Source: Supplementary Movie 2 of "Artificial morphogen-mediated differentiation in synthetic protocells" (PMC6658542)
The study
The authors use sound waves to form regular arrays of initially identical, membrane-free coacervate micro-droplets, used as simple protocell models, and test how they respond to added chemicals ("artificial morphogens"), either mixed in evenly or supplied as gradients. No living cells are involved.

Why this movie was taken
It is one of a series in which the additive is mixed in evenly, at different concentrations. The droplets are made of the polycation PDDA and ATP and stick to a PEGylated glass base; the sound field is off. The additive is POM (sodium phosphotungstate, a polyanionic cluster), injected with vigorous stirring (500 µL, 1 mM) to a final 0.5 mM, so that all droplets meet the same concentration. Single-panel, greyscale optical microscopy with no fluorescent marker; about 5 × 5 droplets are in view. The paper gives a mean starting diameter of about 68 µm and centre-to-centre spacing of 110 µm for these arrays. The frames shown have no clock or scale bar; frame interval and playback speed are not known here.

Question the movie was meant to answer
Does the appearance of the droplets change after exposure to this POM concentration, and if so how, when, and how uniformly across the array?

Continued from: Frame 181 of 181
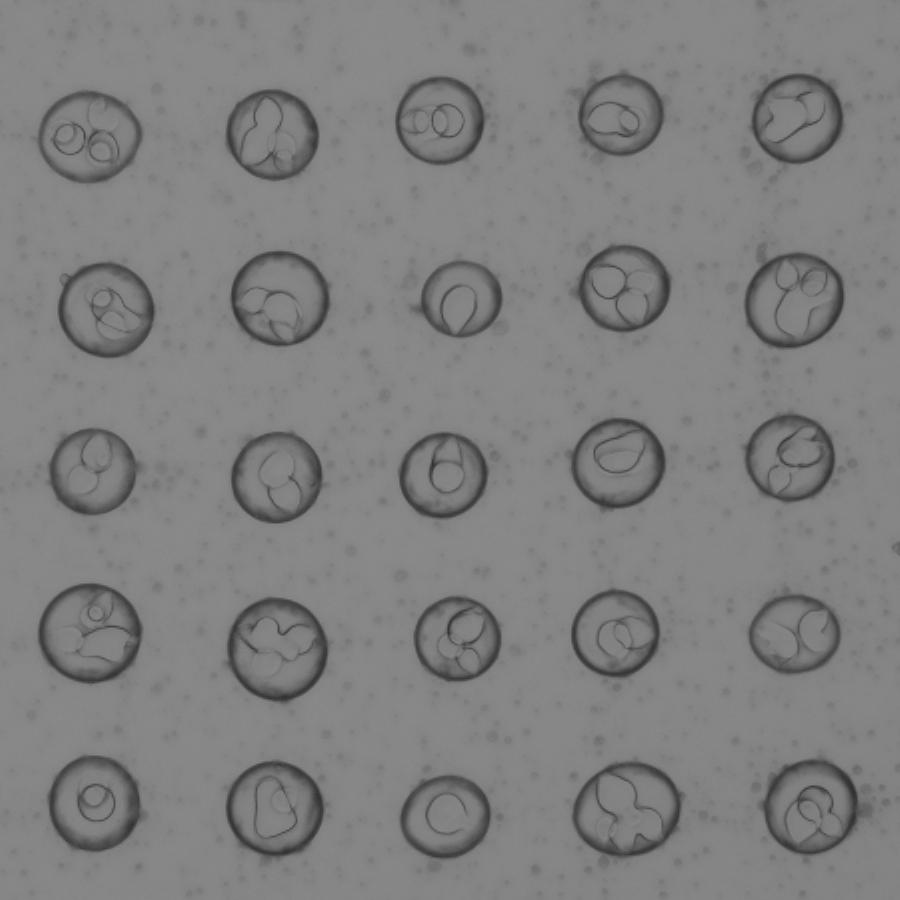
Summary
Each protocell begins as a clear, membrane-free liquid of PDDA and ATP held together by exchangeable charge pairs (frame 1). POM, a compact polyanion, probably competes with ATP for PDDA, rebuilding the surface and destabilising the interior.

Faint inner arcs appear by frame 21 and persist at 36, when small inclusions become visible and many outlines have become slightly more oval. By 54 the whole array holds sharp-edged, probably watery vacuoles, and new ones still appear beside the rims at about 57–69. A few neighbours fuse from about 40 onward. As the PDDA-rich films between vacuoles rupture, fusion becomes most frequent at 63–76 (about a dozen events), continues at roughly half that rate to 106, and is sparse after that. Growth runs alongside: the lone vacuole in the bottom row's third droplet widened about 1.6-fold between 56 and 106, then only about a tenth more, and isolated vacuoles elsewhere slowed in the same way.

The last clear fusions come at about 174, and the array has almost settled by 181, with one to several compartments per droplet, many not round. Outer diameters scarcely change, so the visible remodelling is internal.

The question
The movie clearly answers whether appearance changes, and how: at a nominal 0.5 mM POM, all 25 protocells go from clear (frame 1) to vacuolated (54–56), then coarsen into fewer, larger compartments (106, 181).

It answers timing only partly. The order is secure, but no clock or marked injection gives real time.

The response is uniform in kind but not in detail. Onset is later in the lower left column (36), and vacuole number, fusion time and final shape vary.

It does not show composition, ATP release or a continuous POM–PDDA membrane. One concentration cannot establish dose dependence, but the companion movies suggest it: at 1 and 2 mM the vacuoles are more crowded and most droplets go on to one large lumen, so the 0.5 mM array stops at a multi-compartment stage.

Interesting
1. Vacuoles grow while outer diameters hold: the array mean changed by only about 0.1% between 54 and 181. In the second row's fourth droplet, three unfused vacuoles end at roughly a tenth of the droplet's volume if all are spheres; importing that water would widen it by about 3%. The PDDA-rich phase may condense and expel water internally, or increased height may hide uptake, as osmotic water entry is the accepted cause of swelling in related POM vesicles [PMC9910039]. I am confident of the observation, not the cause. Confocal volume measurements with labelled PDDA and ATP would separate these.

2. Films rupture within a frame or two, yet cusps and hourglass shapes persist (the top row's second droplet, 181). Early small products round within a few frames, later large ones hardly at all. The matrix may be viscous and stiffening, or vacuoles pinned near the rim; larger size alone also slows rounding. My confidence is moderate, since refraction and overlap distort some outlines. FRAP and microrheology at successive stages, with optical sectioning, would test this.

3. Protocells meeting the same nominal concentration follow different routes: the bottom row's third keeps one main vacuole, while others start with several. Chance nucleation, droplet size or local flow could cause this. The variation is clear, its cause uncertain. Repeating the exposure on size-matched droplets, while mapping flow and the first inclusions, would distinguish them.

